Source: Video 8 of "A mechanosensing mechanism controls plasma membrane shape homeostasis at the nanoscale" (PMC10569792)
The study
The authors stretch cultured fibroblasts on an elastic PDMS sheet, release the stretch (which compresses the cells), and test what the curvature-sensing I-BAR protein IRSp53 and actin regulators do at the plasma membrane.

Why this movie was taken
It is one of a series testing IRSp53 mutants. The cell is an IRSp53-null mouse embryonic fibroblast given back untagged IRSp53, overexpressing an EGFP-tagged mutant. The caption says I408P (probably the text's I403P, an SH3-domain loss-of-function mutant); Video 7 has the same caption, so the mutant is uncertain. Left: wider view; right: magnified red box. Rows, inferred from the merge colours: mCherry-membrane (magenta in merge), EGFP-mutant (green in merge), merge. Live widefield fluorescence, 60x objective, one image every 3 s; printed clock 0 to 9 min, labelled Relaxed at the start and Release at the end. Protocol: relaxed, 5% equibiaxial stretch for 3 min, then release for 3 min. No scale given.

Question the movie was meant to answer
How do the membrane and mutant IRSp53 signals behave, in place and time, before, during and after stretch?

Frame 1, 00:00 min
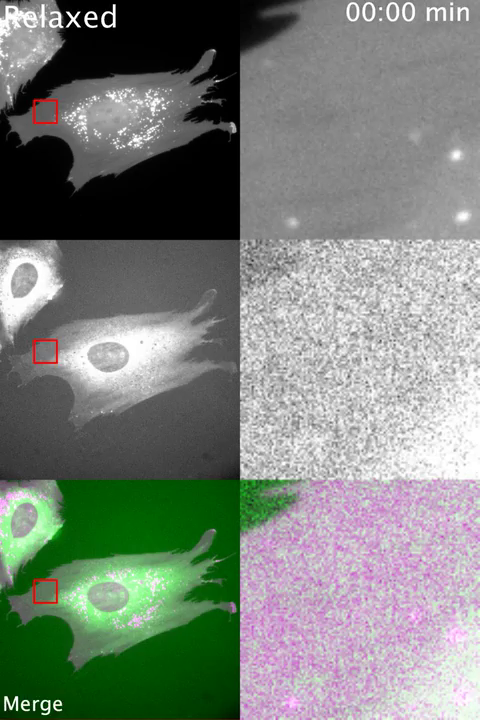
This fibroblast is spread and polarised on the elastic sheet, with a broad body drawn out into tapered processes, and its plasma membrane is in its resting, relaxed state. A membrane of this kind can stretch only slightly, so a cell pulled outward must draw on folds or internal stores. In other fibroblasts, release then leaves surplus membrane in small reservoirs, 0.5 to 1 µm wide, that actin and ATP help to resorb within about two minutes [PMC4490354]. IRSp53 could link the two steps: its I-BAR domain senses negative membrane curvature [PMC4634128], and its SH3 domain binds actin regulators such as VASP [PMC3608619]. Sibling movies carry printed labels for the CRIB, ΔI-BAR and W413G mutants, so this unlabelled cell is probably the other SH3-dead form, which may still sense curvature. The untagged IRSp53 also present is invisible here and could mask a defect.

At rest, the mCherry-membrane marker is nearly uniform across the magnified thin periphery, so no evaginations are resolved. The few bright spots there, like the many around the nucleus, are probably endosomes or lysosomes carrying the marker. The EGFP-mutant is mostly diffuse, lower in the nucleus and strongest around it, where the cell is thicker, which suggests a mainly cytosolic pool. A short row of EGFP puncta along one long margin has little matching membrane signal and may mark adhesions. In the magnified periphery the signal is close to noise, so weak enrichment would be missed.

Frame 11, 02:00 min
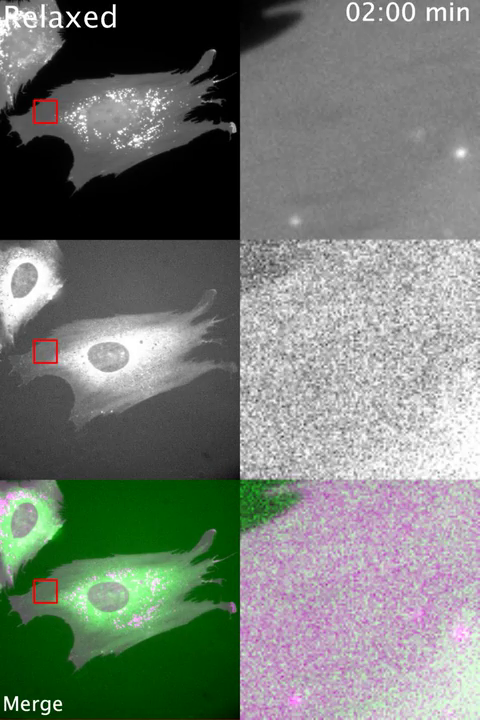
At rest, the fibroblast holds its shape and shows no resolvable membrane remodelling over these two minutes. Its tapered processes and the edge beside the magnified region keep their outline, and the mCherry-membrane marker stays smooth across the thin periphery. Any bulges appearing at release will therefore stand out against a quiet baseline.

The bright spots are behaving like internal vesicles: one is still present at 1 min and gone from its place by 2 min, while its neighbours remain and shift only slightly together, as sample drift would do. That vesicle was probably carried away or out of focus, as expected of an endosome or lysosome; fusion with the plasma membrane is possible but not shown.

The EGFP-mutant remains diffuse in the magnified periphery, with no clusters above the noise, and its puncta along the long margin stay in place, as stable adhesions would. The slight dimming is mostly a change in background, because the cell-free area dims by nearly as much as the cell; it does not show protein being lost or moved.

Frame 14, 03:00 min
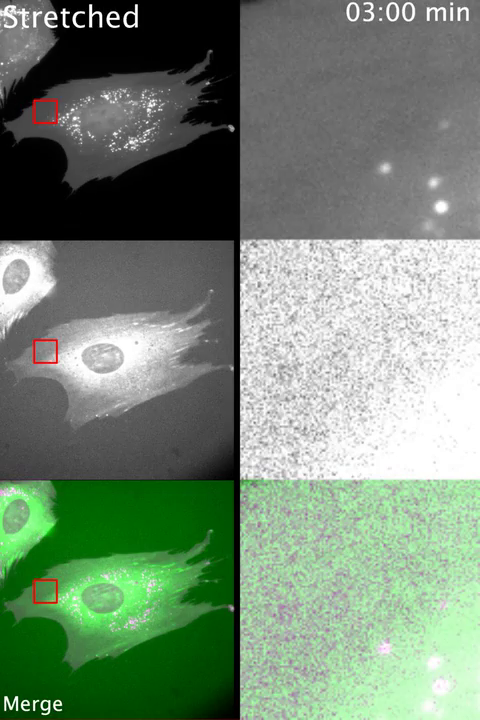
The fibroblast is now stretched with its substrate. The gap between its nucleus and the neighbouring cell's nucleus has widened by about 5%, what the protocol should give. Its processes end in narrower, more jagged tips, and the rounded lobe on one has become a thin spike. Strain on anchored edges, with local retraction between adhesions, could explain this, although refocusing also sharpens outlines.

The mCherry-membrane marker stays smooth between vesicles, with no resolvable evaginations. This fits membrane held under tension, with the extra area probably drawn from folds too small to see.

The EGFP-mutant looks brighter in the magnified region, but the cell has shifted beneath the box: the cell-free corner is gone, different vesicles are in view, and the box covers a patch closer to the thick cell body. Background brightens across the whole field too, and the thickest part of the region is at the display maximum, so this is not evidence of recruitment and clusters there could not be seen. Short EGFP streaks now stand out near the processes, in the orientation expected of adhesions or actin bundles; the altered nuclear texture suggests a new focal plane may have revealed them.

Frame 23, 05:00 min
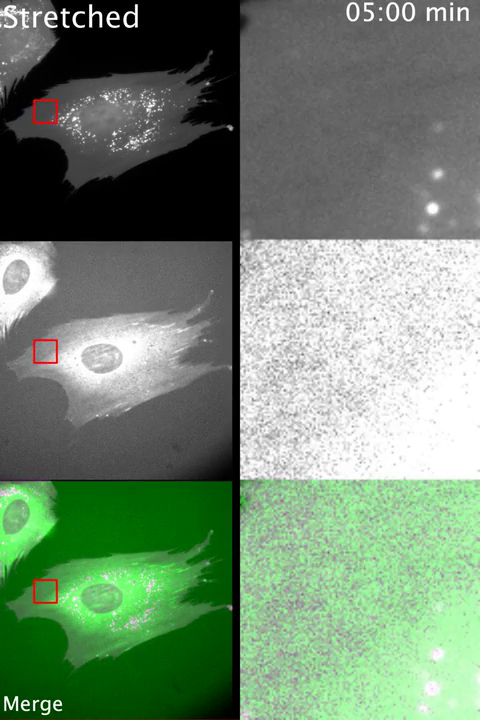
The fibroblast is holding its stretched state. The distance between its nucleus and the neighbour's is nearly unchanged since 3 min, and its jagged processes keep their outline, so its adhesions appear to bear the strain without further visible retraction. The mCherry-membrane marker stays smooth between vesicles. Any reserve that supplied the extra area was therefore probably drawn on early, although tension and slow exchange with internal membrane cannot be read here.

Vesicle traffic continues. One vesicle moves and dims by 4 min and is gone from its place by 5 min, while two neighbours move apart, mostly in the first minute. Drift alone cannot explain that separation, so at least one moved on its own, probably by motor transport. The loss could reflect transport, defocus or fusion, and a similar loss occurred at rest, so it is not evidence of a stretch response.

The EGFP-mutant keeps a nearly constant signal and shows no new clusters in the thin part of the magnified region; the part near the cell body remains at the display maximum and cannot be judged. Its streaks near the processes persist, which fits stable adhesions or actin bundles.

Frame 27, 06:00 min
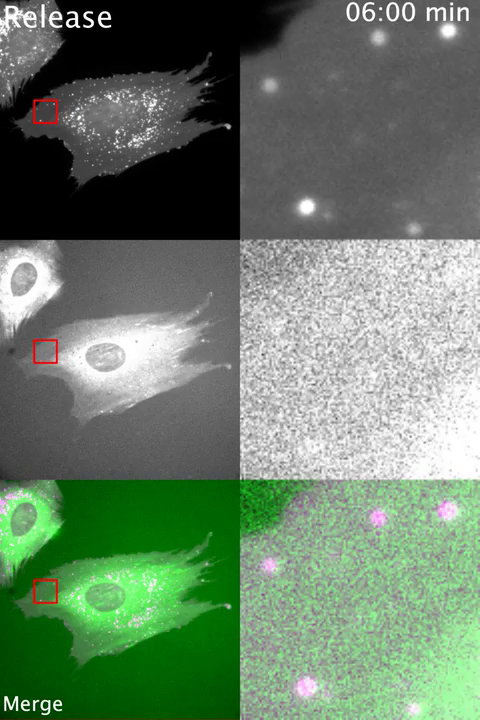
The fibroblast has shortened with its substrate and now appears to hold surplus membrane that it packs into small bulges. The distance between its nucleus and the neighbour's falls by about 5%, undoing the stretch. Small mCherry-membrane spots now dot the thin lobes, about 34 in areas that held eight at 5 min, and the cell margins, smooth under stretch, have become scalloped, with a folded loop on the concave edge. In the magnified periphery, several round, bright spots and fainter ones stand out.

The spots are probably evaginations, where folded membrane concentrates the marker. Compression would produce them if membrane added or unfolded during stretch cannot be reabsorbed quickly enough. The box has slid back over thinner cytoplasm and focus may have changed, so individual spots could still be vesicles; the cell-wide increase and the scalloped margins favour evaginations.

The EGFP-mutant shows no clear enrichment at most spots. A faint brightening at the brightest could be weak binding, extra local volume or bleed-through. The overall EGFP drop in the box reflects its return to thin periphery, not protein loss. Whether the spots flatten will test recovery.

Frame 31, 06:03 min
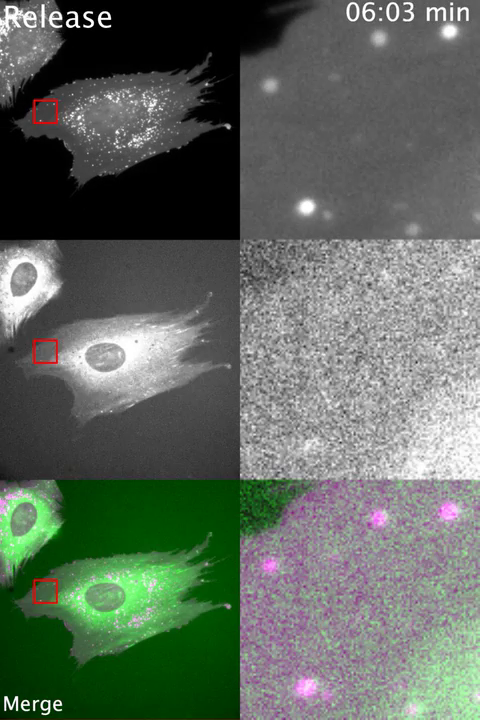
The fibroblast keeps most of its probable evaginations through these three seconds, and its scalloped outline holds, so any general flattening must be slower than this. In the magnified periphery the two brightest mCherry-membrane spots stay at the display maximum, where a small loss would be hidden, and the two moderate ones near the cell margin change little. The spot bordering the thick cytoplasm loses nearly a third of its contrast. The fainter spots are less steady: one beside the brightest becomes clearer, a couple in the middle fade, and another appears at the side facing the cell body. Small vesicles moving through focus, or bulges still forming or relaxing, could do this.

The EGFP image darkens abruptly, but the cell-free background falls by about as much as the cell, so the mutant's own signal has hardly changed. This is background fading, not protein leaving, and the merge looks membrane-rich for the same reason. A weak EGFP patch near the brightest spot persists, and similar faint patches lie beside the far bright spot and one moderate spot. That makes pure noise less likely, but local volume or bleed-through could still explain them.

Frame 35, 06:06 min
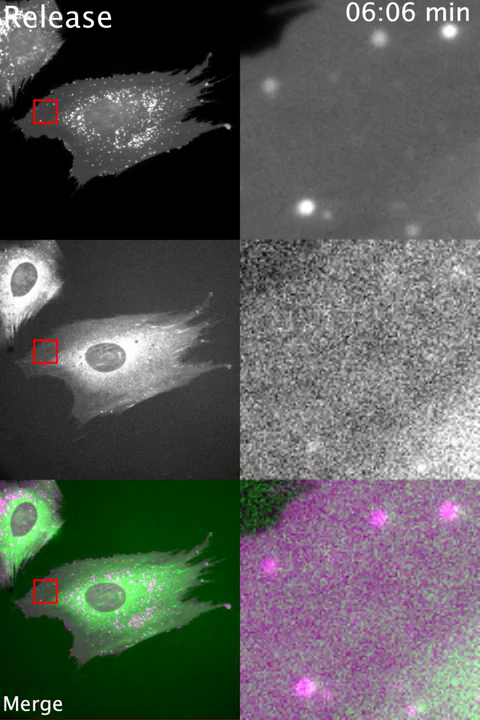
The fibroblast still shows no general absorption of its probable evaginations: over these three seconds the outline holds and the main mCherry-membrane spots keep their positions and most of their brightness. One moderate spot near the cell margin loses about 15% of its contrast and a couple of fainter spots dim slightly, which could be early flattening, vesicles leaving focus or noise.

The EGFP-mutant clearly accompanies more than one bulge. Compact patches sit beside the brightest membrane spot, the bright spot at the far end of the periphery and the dimmer one bordering the thick cytoplasm, all displaced in roughly the same direction, as a small misalignment between channels would produce. The dimmer spot's clear EGFP patch argues against simple bleed-through, though cytoplasm filling a bulge could still mimic binding to its membrane.

The EGFP image darkens again, and once more the cell-free background falls by as much as the cell, so the mutant is neither leaving the periphery nor measurably bleaching over these seconds.

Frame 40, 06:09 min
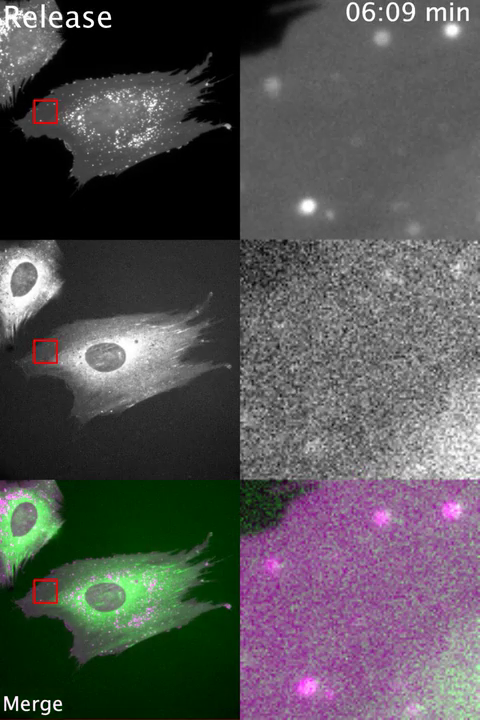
The fibroblast is probably beginning to absorb its smaller bulges nine seconds into the release sequence. The spot bordering the thick cytoplasm has lost about half of its mCherry-membrane contrast since 06:00, and the two moderate spots about a quarter, while the lamella around them is no dimmer. A small focus change could add to this. The two brightest spots are still at the display maximum, so they cannot be judged, and the cell outline holds.

The EGFP-mutant now appears beside all five main bulges. Faint patches join the earlier ones at the two moderate spots, and each sits offset from its membrane spot in the same direction and by about the same amount, so chance noise is unlikely. Patch brightness does not follow membrane brightness: a moderate bulge has an EGFP patch similar to that of the brightest. This argues further against simple bleed-through.

The I-BAR domain may be holding some mutant protein on curved membrane, but cytosol filling the bulges could look the same. In a companion movie labelled ΔI-BAR, the EGFP protein also concentrates at bulges after release, so enrichment like this does not require an I-BAR domain. The continued darkening of the image is background fading; the mutant's signal above it is steady.

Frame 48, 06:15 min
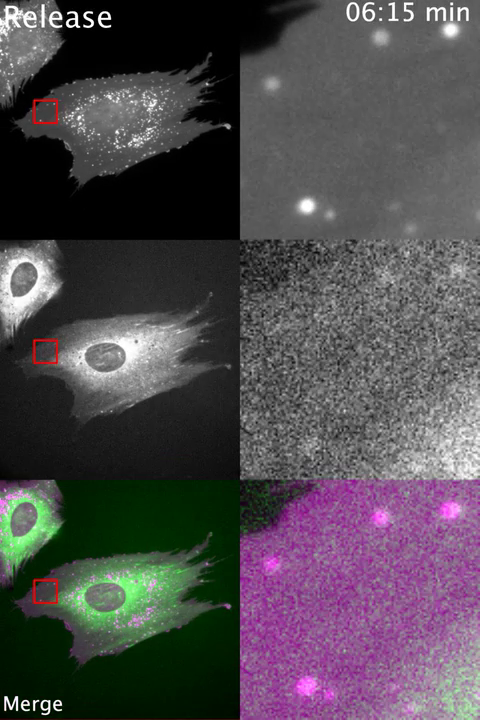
The fibroblast still keeps its larger probable evaginations, although the faintest ones may be flattening. Over these six seconds the moderate mCherry-membrane spots regain some contrast, so part of their dip at 06:09 was focus, while the spot bordering the thick cytoplasm stays at about half its starting contrast and faint spots toward the middle fade into the smooth membrane. Small bulges hold little surplus area and could plausibly be absorbed first, but vesicles leaving focus would look the same. The margins remain scalloped. A spot newly visible at the edge of the box has probably drifted in rather than formed.

The EGFP-mutant stays beside four bulges: the two brightest, a moderate one near the cell margin and the one bordering the thick cytoplasm. Their recurrence with the same small offset makes real local signal likely, whether membrane-bound or cytosolic. The patch at the other moderate bulge has sunk back into noise. Averaged over the thin lobes, the mutant is more concentrated at membrane spots than beside them, so this is not peculiar to the magnified region. The background keeps fading without any gain at the bulges, so there is no evidence of progressive recruitment.

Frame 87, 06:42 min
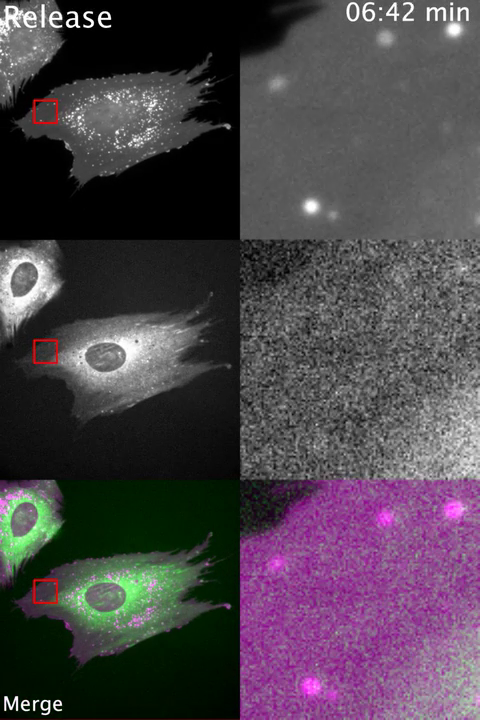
The fibroblast is reabsorbing its smaller bulges while the larger ones remain. Over these 27 seconds the mCherry-membrane spot bordering the thick cytoplasm fades smoothly away, gone by about 06:33, and the two moderate bulges near the cell margin lose about 15% of their contrast without leaving their places. The small companion of the brightest spot also weakens a little. Gradual fading in place fits flattening, with surplus area spreading back into the membrane or being internalised, better than vesicles being transported away. The two brightest persist, but display saturation could hide loss from them. Along the long margin of the cell, some neighbouring bulges begin to elongate and touch.

The EGFP-mutant patches beside the two brightest bulges and one moderate bulge persist through the interval when successive images are combined; their flicker in single images is noise. The patch at the vanishing bulge fades together with its membrane. That coupling is expected whether the protein binds the curved membrane or simply fills the bulge. There is no sustained build-up as bulges fade, so the frames do not link the mutant to flattening, and the untagged IRSp53 could be driving recovery unseen.

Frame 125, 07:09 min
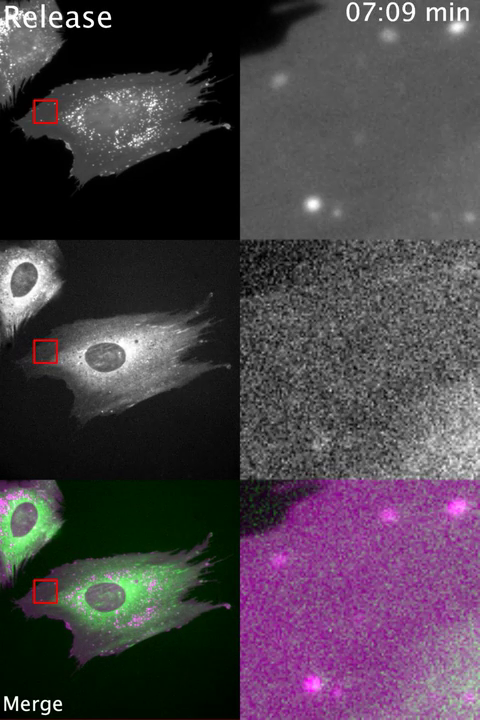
The fibroblast is smoothing its surface slowly and unevenly more than a minute after release. Across its thin lobes the mCherry-membrane bulges have lost about a third of their average contrast since 06:00, far more than the few percent lost by the surrounding membrane. The scallops along the margins grow shallower, while the folded loop on the concave edge condenses into a bright patch. Along the long margin, separate bulges continue to stretch out and join into a short, irregular ridge, so surplus membrane is being redistributed as well as lost.

In the magnified periphery the four remaining release-born spots shift together. The brightest stays at the display maximum, the far one dims slightly and the two moderate ones lose a little more. The brightest bulge's small companion persists. A faint spot bordering the thick cytoplasm moves farther into the region, against the shared drift, which suits a transported vesicle better than a bulge fixed in the membrane.

The EGFP-mutant stays beside the brightest bulge, the far one and one moderate bulge with its usual offset, about as clearly at the far bulge as at the brightest. None builds steadily: this fits limited association or cytosol filling the bulges, and does not show progressive recruitment.

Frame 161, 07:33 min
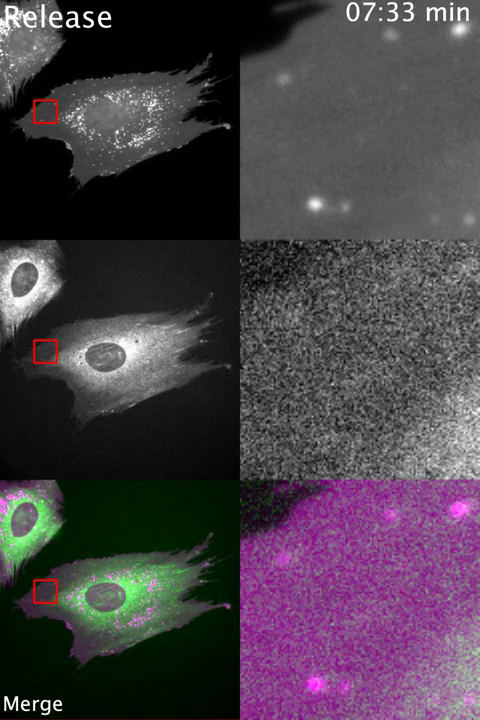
The fibroblast continues to smooth its periphery unevenly about a minute and a half after release. One moderate mCherry-membrane bulge near the cell margin dims by about a quarter almost in place and the other changes less; the faint spot in the middle fades nearly into the surrounding membrane. The brightest bulge now falls below the display maximum and loses about a tenth of its signal, so it is fading too; the far one weakens slightly. Gradual fading without departure fits flattening or local internalisation. Along the long margin, the row of bulges has largely merged into a continuous, branched streak.

The brightest bulge's small companion moves away from it, well beyond the small shared drift, and from about 07:27 a faint band appears between them. It may be a mobile vesicle, part of a short tubule, or a small fold like those forming at the margin, so its persistence should not be used to judge flattening.

The EGFP-mutant patches beside the brightest and far bulges weaken by about a third to a half over this interval but remain above noise when images are combined, as does the one at the moderate bulge. Mutant signal therefore declines as the bulges themselves shrink, which cannot separate release from the membrane from loss of local volume.

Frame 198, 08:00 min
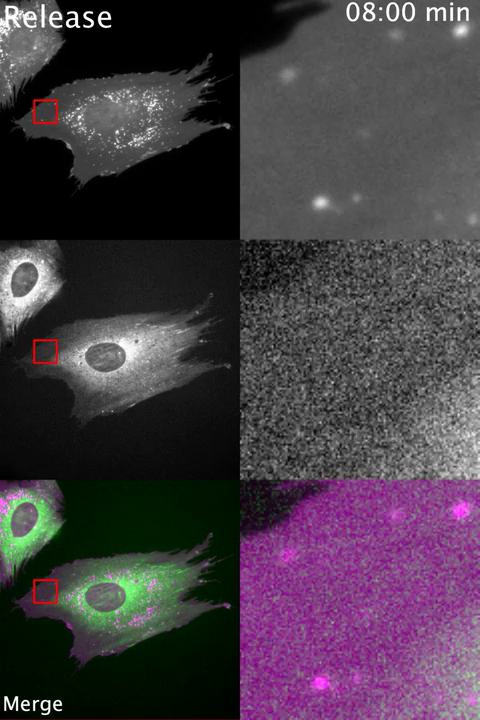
The fibroblast still holds its larger probable evaginations two minutes into release, and its recovery remains uneven. The brightest mCherry-membrane bulge loses about a tenth of its signal and the one at the far end less. One moderate bulge near the cell margin fades further and blurs in place, as flattening or slight defocus would produce, while the other changes little. The merged streak along the long margin persists, and the scallops there keep shrinking.

The brightest bulge's small companion keeps moving away, beyond the shared drift, and a short faint tail remains on the bulge without following it. This keeps a mobile vesicle plausible; the tail could be a small tubule, an elongating fold or another dim vesicle. The faint spot in the middle becomes visible again, so its earlier fading should not be counted as flattening: it may be a vesicle moving through focus.

The EGFP-mutant patches beside the brightest, far and one moderate bulge are now weak and can be told from noise only when images are combined. Their apparent absence in single images therefore does not establish release from the membrane. There is no build-up as bulges fade.

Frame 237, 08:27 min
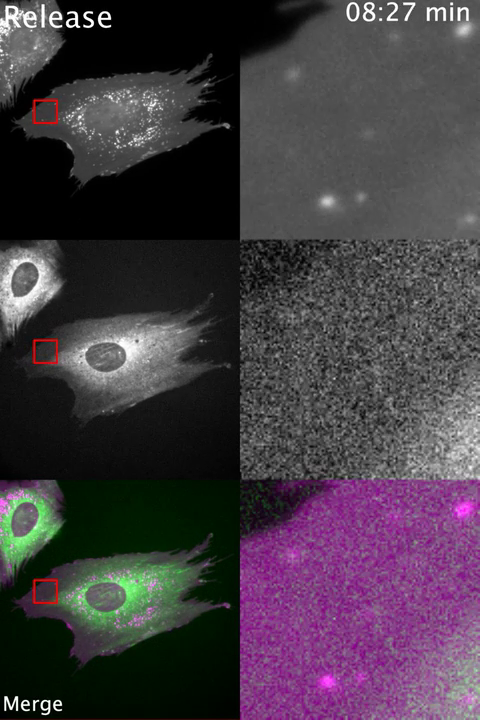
The fibroblast's two brightest probable evaginations are now shrinking clearly, nearly two and a half minutes into release. Each loses close to a fifth of its mCherry-membrane signal in this interval, while the membrane around them dims by only a percent or two, so large bulges are being absorbed too, only later or more slowly than small ones. The moderate spot near the far bulge fades by about a third and the other by about a fifth.

The faster-fading moderate spot grows more diffuse and does not follow the shared drift exactly. Flattening could distort it that way, but a vesicle moving or defocusing would too. A faint spot bordering the thick cytoplasm disappears, probably a vesicle leaving focus. The brightest bulge's companion stops receding and edges slightly back, suiting a vesicle whose transport has paused or a tethered structure.

The EGFP-mutant is barely detectable beside the bulges: a weak patch at the fading moderate spot lasts longest in combined images, while those at the two brightest sink into noise by the end. Their membrane is still raised, so the mutant is not visibly retained, although weak binding would be missed.

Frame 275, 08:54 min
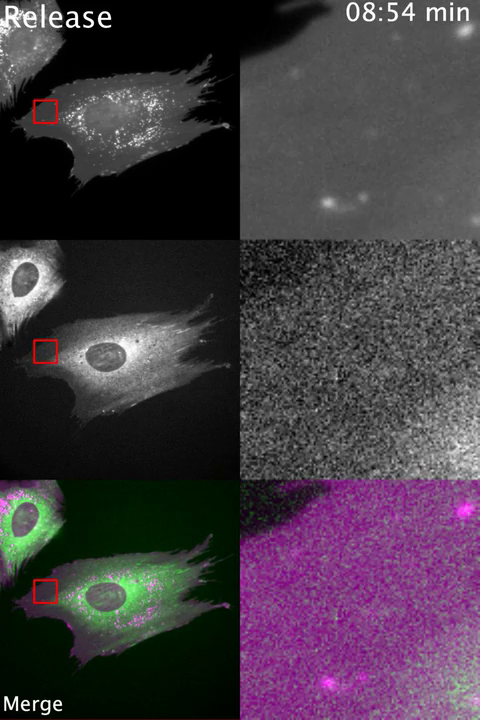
The brightest evagination and its companion now look connected. By about 08:42 a faint, curved band of mCherry-membrane signal links them, and it persists through 08:54 while the bright spot loses a further 15% or so. The link recalls the band seen around 07:30. It could be an endosomal tubule drawn out by motor proteins, but the bulges along the cell's long margin have already elongated and fused into similar streaks, so a collapsing bulge spreading into a fold or tubule of surface membrane is at least as likely. A slight focus change could also have revealed an existing connection.

The far bright spot changes little in this interval, while the two moderate spots become much smaller and fainter almost in place, losing a third to a half of their contrast. Flattening explains this well, but vesicle defocus could contribute.

The EGFP-mutant shows no sustained enrichment along the band or at the spots. Its one bright point in the thin periphery matches no membrane structure and stays fixed, more like a camera hot pixel than a protein cluster.

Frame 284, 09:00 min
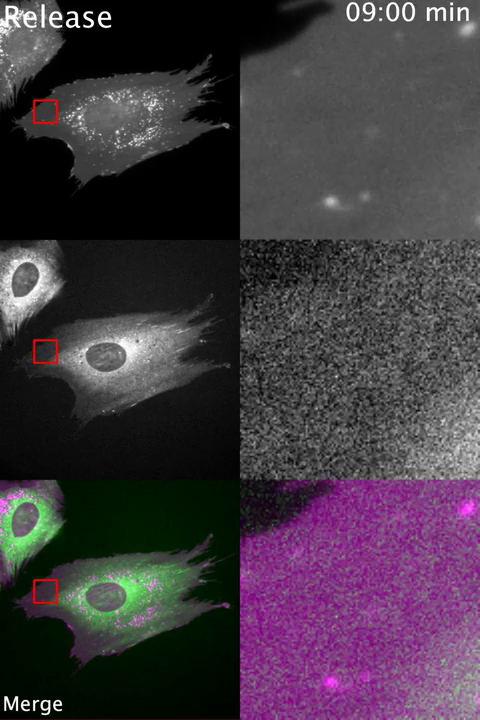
The fibroblast does not visibly change its membrane over the last six seconds. The two brightest mCherry-membrane spots, the two moderate ones and the faint central one all shift together by about the same small amount. The brightest spot and its companion keep their spacing, and the band between them looks fainter but is still traceable, so the probable fold or tubule has neither clearly broken nor retracted.

Three minutes after release, the periphery is therefore smoother but not fully recovered. Bulges across the thin lobes keep, on average, a little under half of their 06:00 contrast, while the lamella marker has dimmed by only about a tenth; even the brightest in the magnified region has lost about half. The margin is nearly smooth again, apart from the bright patch on the concave edge and the merged streak along the long side. Slow, uneven flattening or internalisation explains most of this, although some spots behaved like vesicles.

The EGFP-mutant remains diffuse, without measurable enrichment at the remaining spots. Its isolated bright point stays put while the cell drifts, strengthening the hot-pixel reading. The mutant's association with bulges was real but modest and faded with them; cytosolic filling, noise and the invisible untagged IRSp53 prevent a firm conclusion about its function.

